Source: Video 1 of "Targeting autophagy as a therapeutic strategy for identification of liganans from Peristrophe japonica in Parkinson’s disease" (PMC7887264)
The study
The authors separate compounds from the medicinal plant Peristrophe japonica, including justicidin A (JA), and test their effects on autophagy and in cell, C. elegans and rat models of Parkinson's disease.

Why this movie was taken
To follow the autophagy reporter in live cells over time during JA treatment. The cells are U87 human glioma cells stably expressing RFP-GFP-LC3. LC3 is diffuse in the cytoplasm or gathered in puncta on autophagic membranes. GFP (green) is quenched in acidic compartments while RFP (red) is more acid-stable, so puncta with both signals are usually read as autophagosomes and red-only puncta as autolysosomes. Right panel: wide field with a white box; left panel: apparently the boxed region enlarged. The movie is described as covering 24 h, in 340 frames; no clock or scale bar is visible in the frames checked. The JA dose for this movie is not certain, and no untreated control is shown.

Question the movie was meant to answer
Do the distribution and the relative green and red signals of the LC3 reporter change during JA treatment, and if so, when and how?

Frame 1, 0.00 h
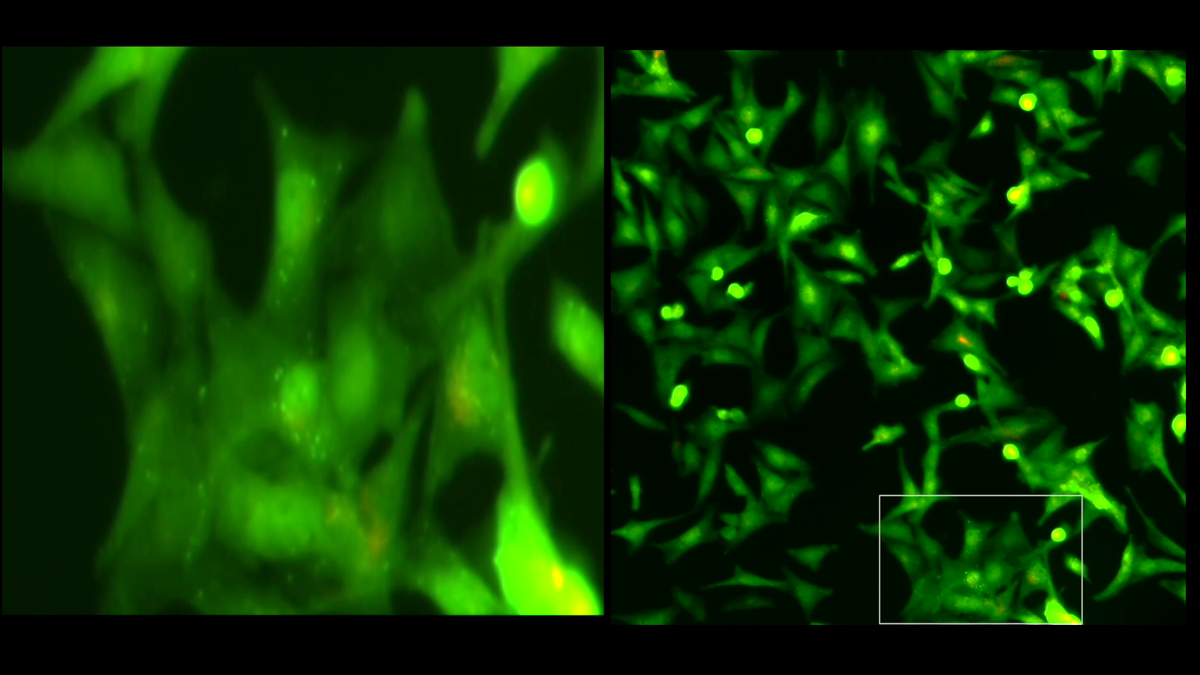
These U87 glioma cells carry LC3, the protein that marks autophagic membranes, fused to both RFP and GFP. LC3 normally waits as a soluble pool in cytoplasm and nucleus. When autophagy starts, it is coupled to phosphatidylethanolamine on the growing phagophore, which closes around cargo as an autophagosome and then fuses with acidic lysosomes. Acid quenches GFP before RFP, so the tandem tag can separate autophagosome formation from delivery to lysosomes. The experiment asks whether justicidin A shifts this balance.

At the start, most of the reporter is still soluble: GFP-dominated signal fills the spread, spindle-shaped cells smoothly and is strongest over many nuclei, where the cell is thick and LC3 is known to accumulate. A few cells already hold small GFP-positive puncta, some clustered beside a nucleus, probably autophagosomes from basal autophagy, although their RFP content is hard to judge against the diffuse pool. A few others have RFP-enriched patches next to the nucleus, where lysosomes commonly gather, suggesting some reporter has already reached acidic compartments. Autophagy therefore appears low but not absent, and varies from cell to cell. Scattered rounded, very bright cells could be mitotic, loosely attached or dying; their thickness concentrates signal, so their brightness does not indicate autophagy.

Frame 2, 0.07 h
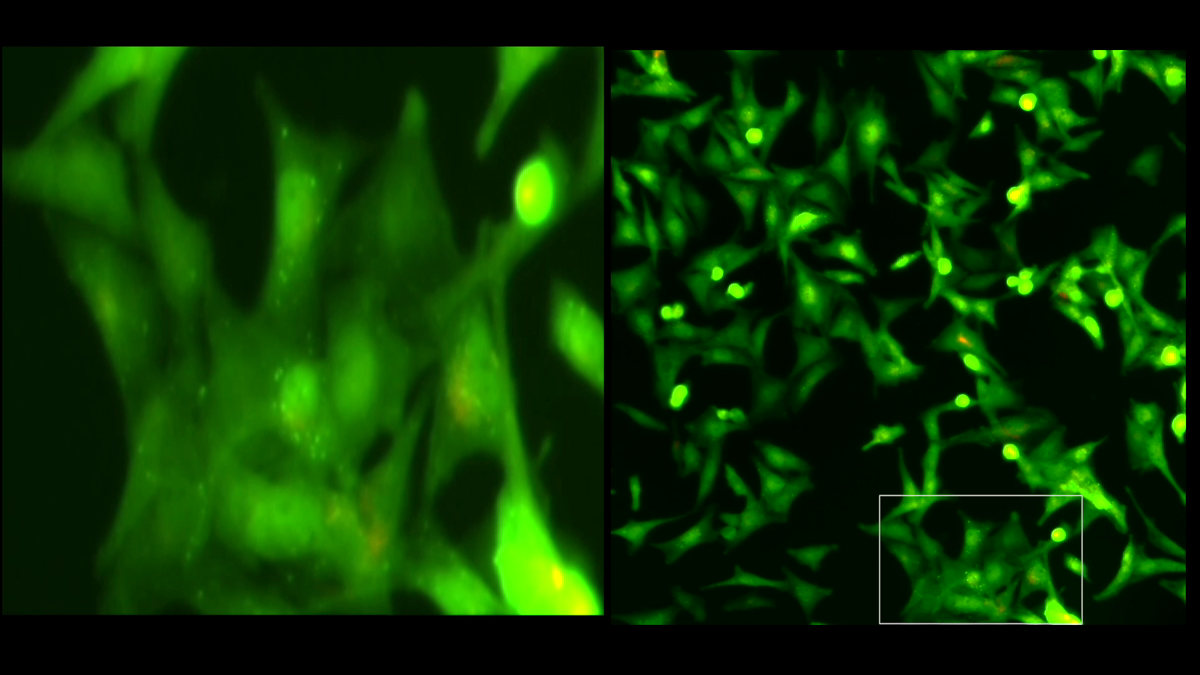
The autophagy system cannot be judged over this step, because the second frame repeats the first: every LC3 vesicle, the soluble pool and the RFP-enriched perinuclear patches are in exactly the same state. In other cells autophagosomes often travel along microtubules within seconds to minutes, so complete stillness of all puncta in all cells at once would be unlikely even if some were tethered or paused.

The starting picture therefore stands as the baseline: LC3 mostly soluble in cytoplasm and nucleus, few GFP-positive puncta, little RFP-enriched signal. An early response to justicidin A could be under way upstream of LC3, in signalling that would not show here, but this interval gives no evidence for or against it, and the puncta should not be called immobile.

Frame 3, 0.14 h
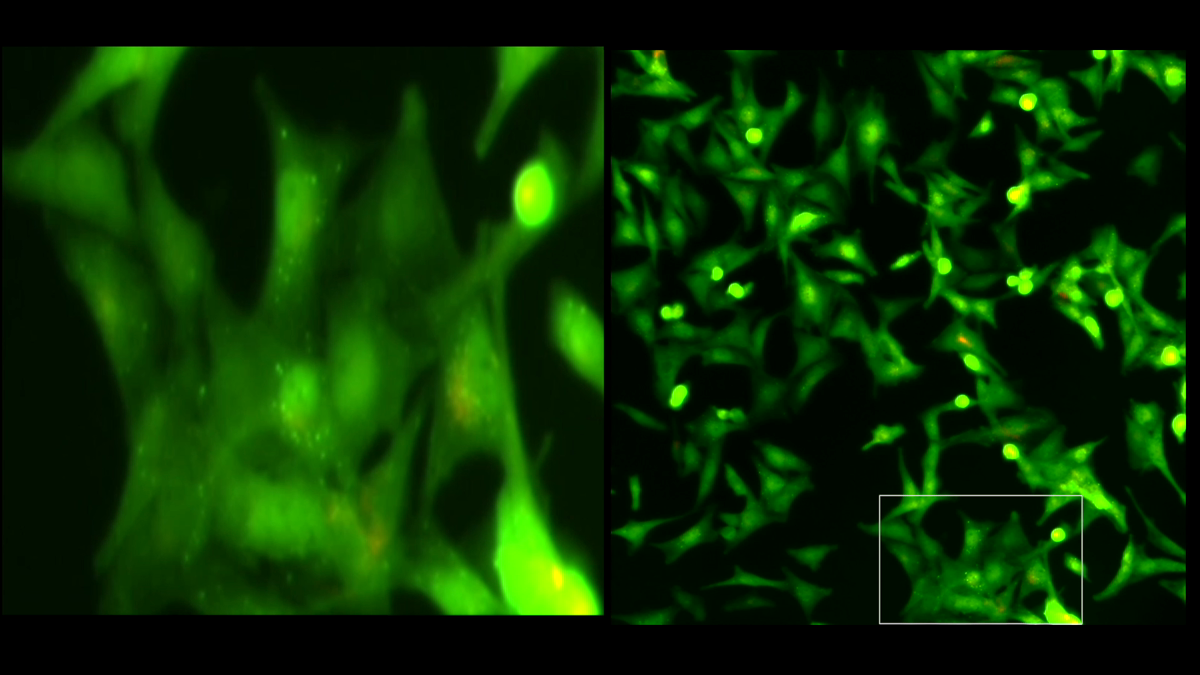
The LC3 system is still at its starting balance, but its vesicles now show some movement. In the upright spindle cell, the puncta beside the nucleus and near the tip keep their places. Those in the cytoplasm on the opposite side of the nucleus have rearranged slightly, with a few more resolved as separate spots. In the neighbouring cell, the small cluster beside the nucleus has also shifted a little. These are probably existing autophagosomes moving short distances along microtubules or in and out of focus. The background haze between cells also drops here, which makes faint puncta easier to resolve, so the few extra spots are not evidence of new LC3 recruitment.

The diffuse pool has not drained once that haze is allowed for. The RFP-enriched perinuclear patch looks the same, but minutes are too short to expect visible delivery to acidic compartments. At least some puncta are clearly mobile, so they are not permanently tethered.

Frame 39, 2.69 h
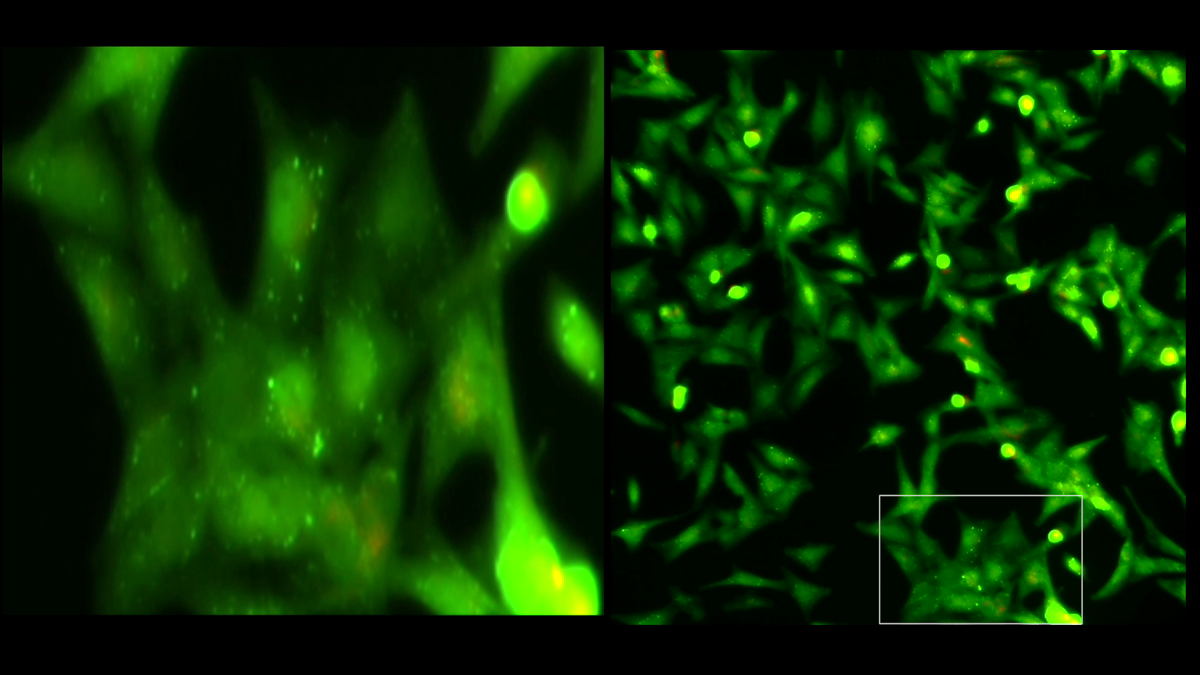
LC3 is gathering on more vesicles, and the change starts early. GFP-positive puncta in the upright spindle cell nearly double within the first hour, cells on the opposite side of the group follow, and across the enlarged group detectable puncta rise by roughly 60% by about 1.9 h, then level off to 2.7 h. Around the central nucleus they do not clearly become more numerous; instead they brighten and gather into compact clusters, perhaps through transport toward the cell centre or vesicle fusion. Falling background haze could help a little in the first half hour, but the rise continues after it.

Retained GFP suggests that most of these vesicles are not strongly acidified, so they are probably autophagosomes. They could accumulate because justicidin A speeds their formation, or because fusion or acidification lags; without an untreated control, an effect of handling or imaging also remains possible. The soluble pool does not measurably dim, so the recruited fraction is small.

The RFP signal cannot report delivery here: the enlarged rounded cell's GFP body shifts by about a quarter of its width while its RFP stays put, so RFP was apparently not updated as the cells moved. The RFP edge beside the spindle nucleus fits the same offset.

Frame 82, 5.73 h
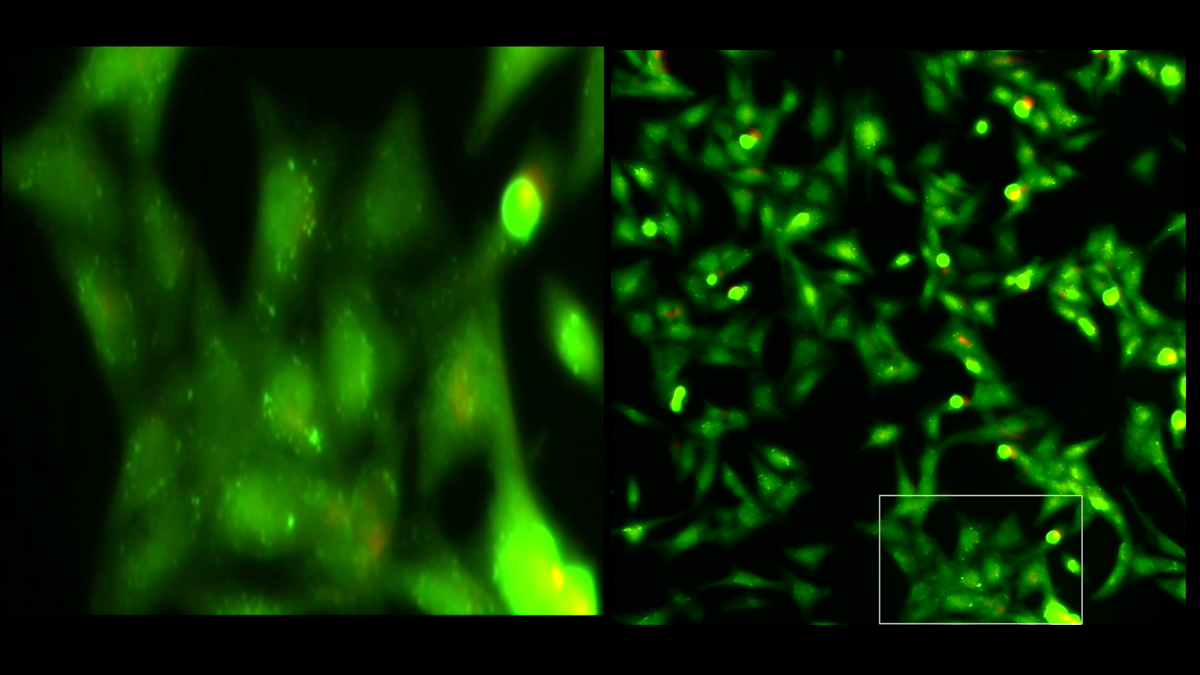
LC3-positive vesicles are now largely being maintained and rearranged, with small local gains. The cell beside the central one gains fine GFP-positive puncta along its nucleus by about 3.8 h, and the central cell gains a few, but the group as a whole keeps roughly the number it had at 2.7 h. Formation and loss of visible autophagosomes may therefore be near balance, or both slow. The central cell's cluster persists but keeps changing shape, consistent with vesicle transport and docking near the nucleus.

Beside the spindle nucleus, the RFP that seems to join the GFP puncta is better explained as an older RFP image left behind while the cells drift: it lies on the flank the nucleus has moved away from, and the rounded cells' RFP crescents lean mostly the same way. This is not evidence of partly acidified vesicles. For the same reason, unchanged RFP-rich patches do not show that autolysosome build-up lags. Only the GFP record is informative here, and it cannot separate faster formation from slow fusion or acidification.

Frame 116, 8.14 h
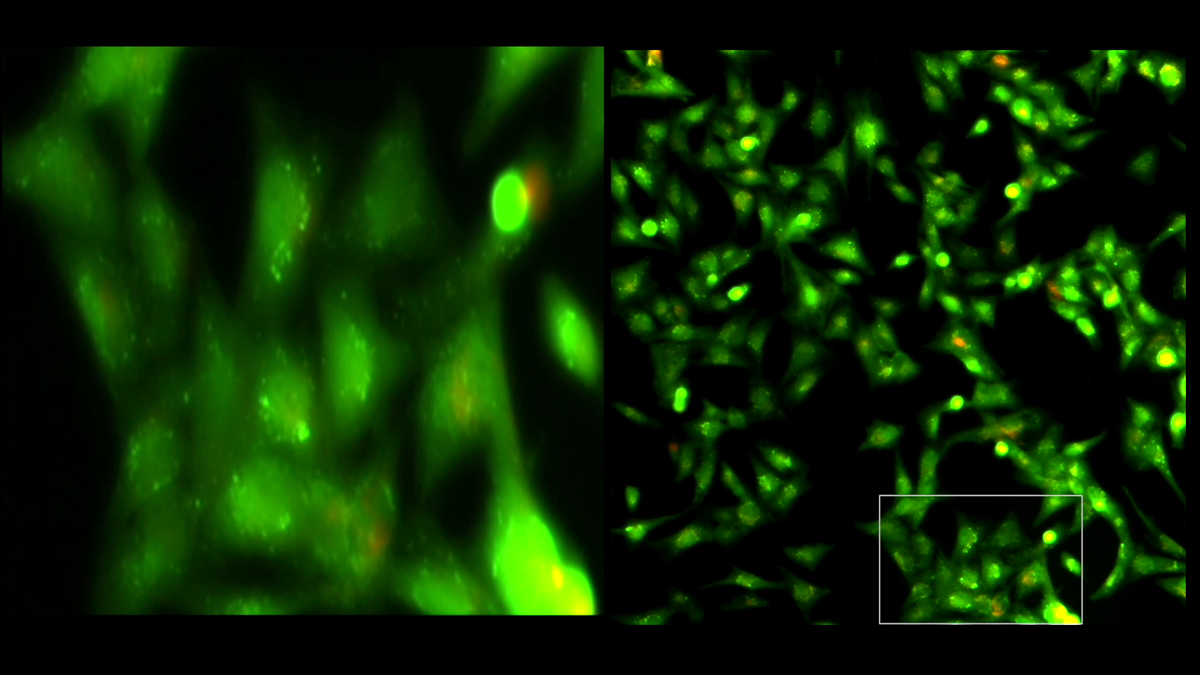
LC3 stays on GFP-retaining vesicles, and the system now shows redistribution, not accumulation: the number of detectable puncta is about the same at the end of this interval as at its start. In the upright spindle cell, bright puncta gather near one end of the nucleus from about 6.9 h. The central cell's cluster repeatedly stretches and compacts, probably through microtubule transport and docking. In other cells, less acidic autophagosomes sit mainly near the nucleus and acidic ones toward the periphery (PMC8732932), so perinuclear gathering alone does not indicate fusion with lysosomes.

The wide field turns abruptly more granular and RFP-rich at 8.00 h, and the displaced RFP of its rounded cells jumps back onto them, while the enlarged cells show no matching jump. A fresh RFP image with refocusing explains this; a burst of lysosomal delivery would not move RFP back onto cells.

The enlarged rounded cell's GFP body moves further from a stationary RFP body. In the enlarged cells RFP is therefore still an old record and says nothing about whether acidified vesicles are building up.

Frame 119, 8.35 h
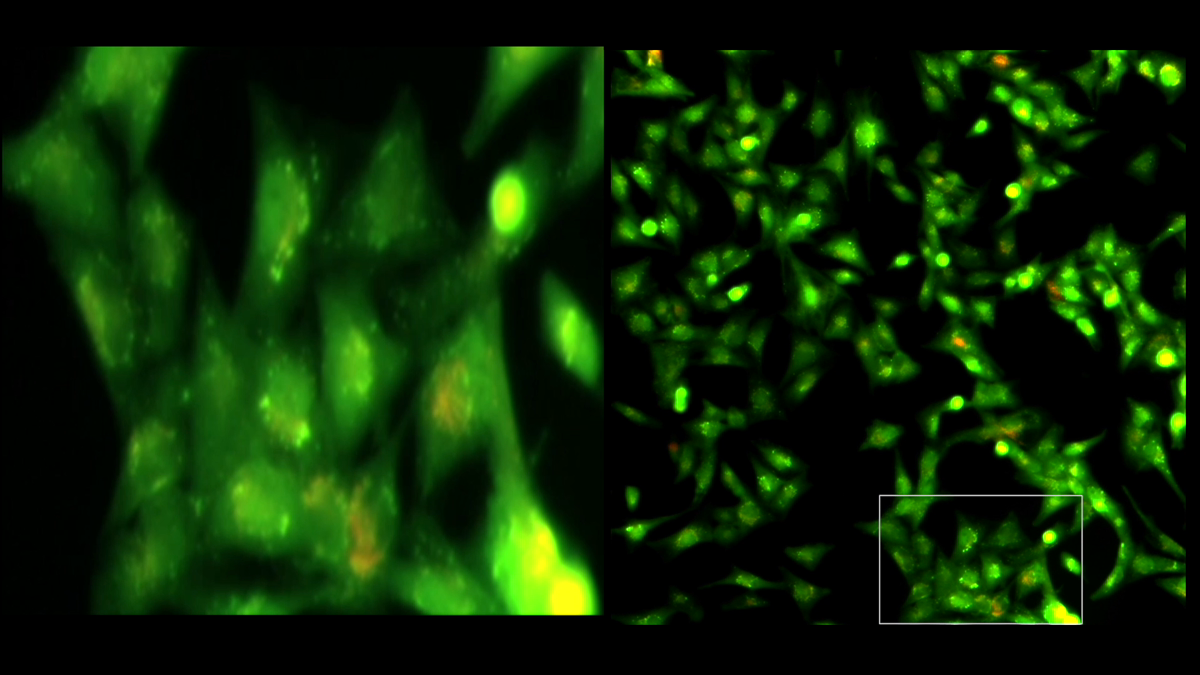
The autophagy system can now be compared with its starting state, because the RFP of the enlarged cells is renewed between 8.14 and 8.21 h and again lies on the cells. Many GFP-positive puncta keep their places across the step, so nothing sudden happened; the new RFP shows what built up over the preceding hours. Perinuclear RFP is stronger in every enlarged cell examined, about 1.7-fold in the cell that was RFP-rich at the start and about 2.5 to 4-fold in cells that were nearly smooth, while their GFP changes by no more than about a third. This fits growing delivery of LC3 to acidic compartments, where RFP survives and GFP is quenched. The unequal rise argues against a simple gain change, but an altered black level or focus could still contribute.

RFP-rich vesicles form lobed or streaky perinuclear masses in two cells, probably clustered autolysosomes or lysosomes holding quenched reporter. In the spindle and central cells, RFP overlaps the GFP-retaining clusters, as expected for autophagosomes or vesicles only partly acidified. Delivery therefore seems to proceed, but incompletely.

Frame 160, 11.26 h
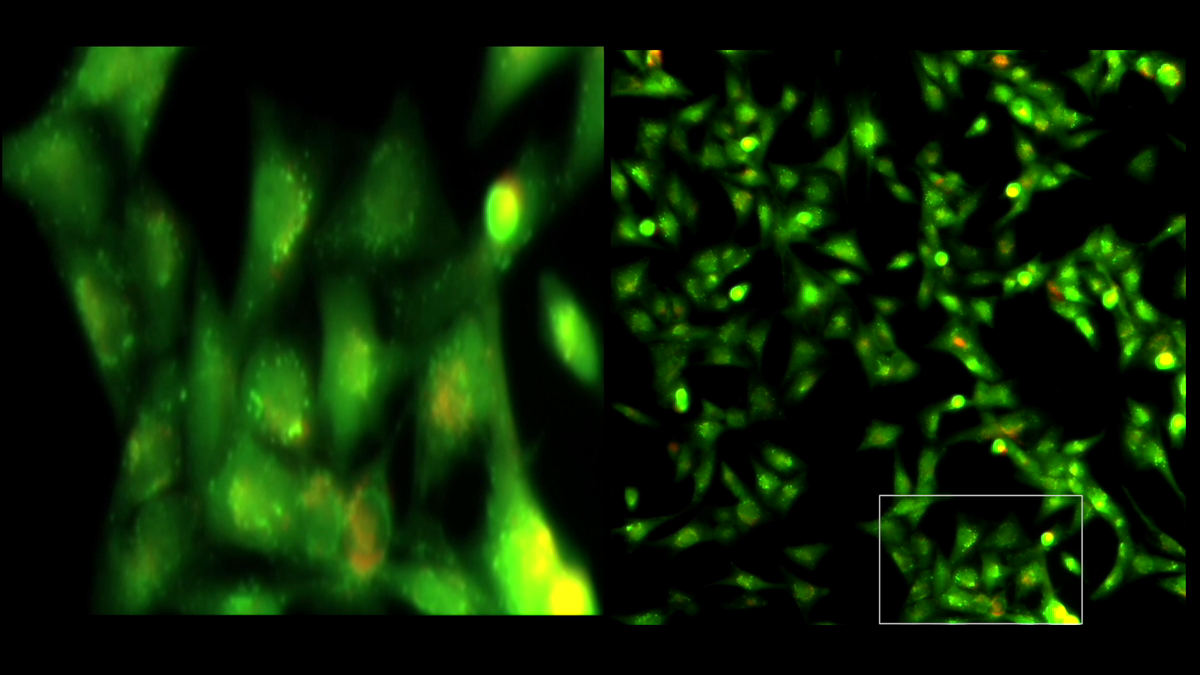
LC3-bearing vesicles resume accumulating and spread around the nuclei: detectable GFP-retaining puncta rise by about a third over these three hours, most clearly in the cells on the far side of the group. Somewhat sharper focus may contribute. In the central cell, they form a fuller arc around the nucleus, and the cluster on one flank becomes larger and elongated from about 9.8 h, probably as autophagosomes converge by microtubule transport. The spindle cell and its neighbour also show more distinct puncta along their nuclear borders.

Small RFP-rich spots appear beyond the end of the spindle cell's GFP cluster from about 9.8 h and beside the central cell's cluster by about 10.8 h, but these lie where those clusters stood at 8.2 h. The GFP clusters have moved off an RFP image that stays fixed, just as the rounded cell's GFP body slides away from its RFP. They are therefore not evidence of newly acidified vesicles, and the constant extent of the RFP-rich masses says nothing about delivery. Rising GFP-positive puncta mean that formation outpaces clearance, or that fusion and acidification are slow.

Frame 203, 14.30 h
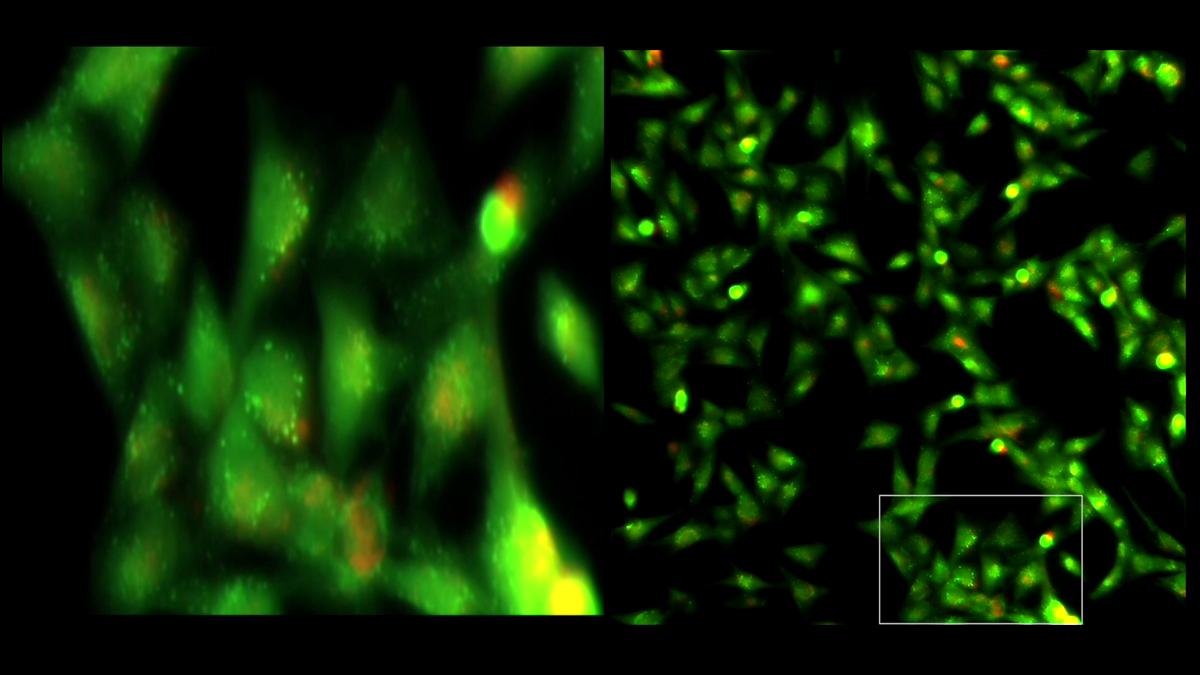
LC3 vesicles are now rearranging more than accumulating; detectable GFP-retaining puncta rise by only about a tenth. In the central cell, the compact cluster on one nuclear flank loosens from about 13.3 h into a row of separate puncta, probably by dispersal along microtubules, and more individual vesicles become countable around this nucleus. In the cell just below, the bright GFP over the perinuclear region dims by roughly a tenth to an eighth, while separate puncta remain. Dispersal, a change in cell thickness, bleaching or quenching after lysosomal fusion could explain this, and GFP alone cannot separate them.

Neither change shows a shift toward acidic compartments. The RFP-rich spot beside the central cluster stands apart because the GFP vesicles have left it, and the lower cell looks more RFP-weighted because its GFP faded over an unchanged RFP image. The rounded cell makes the same point on a larger scale: its GFP body has moved away by about half its width since 8.35 h, leaving its RFP behind. Many GFP-retaining puncta persist, so acidification of the LC3 pool is still incomplete.

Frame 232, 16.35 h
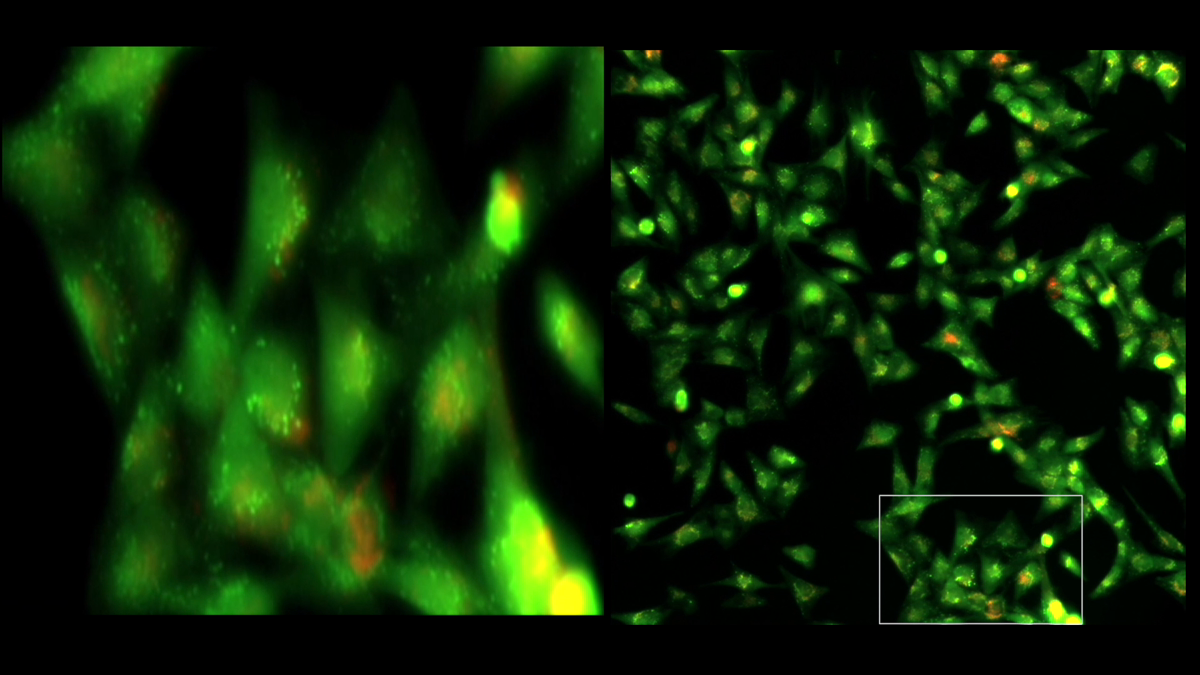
LC3 vesicles are close to a holding state: autophagosomes keep rearranging around the nuclei with no net rise in number. In the central cell, GFP-retaining puncta still form a loose arc around the nucleus. The cell to its side shows somewhat crisper perinuclear puncta and streaks from about 15.3 h, from modest clustering or better focus. New vesicles may be roughly balanced by clearance, or both may be slow; persistent GFP puncta show that acidification of the LC3 pool remains incomplete.

The RFP-rich spots beside the central and spindle clusters, and the large RFP-rich masses, stay exactly where they were, as a held RFP image would, so their persistence is not a sign of stalled or stable autolysosomes. At 16.00 h the wide field abruptly turns granular and several of its rounded cells lose their RFP caps, as at 8.00 h: a new RFP image and refocusing, not a burst of autophagy. The enlarged cells have not yet been renewed. Their rounded cell overlaps its RFP a little more only because its GFP body has moved partly back.

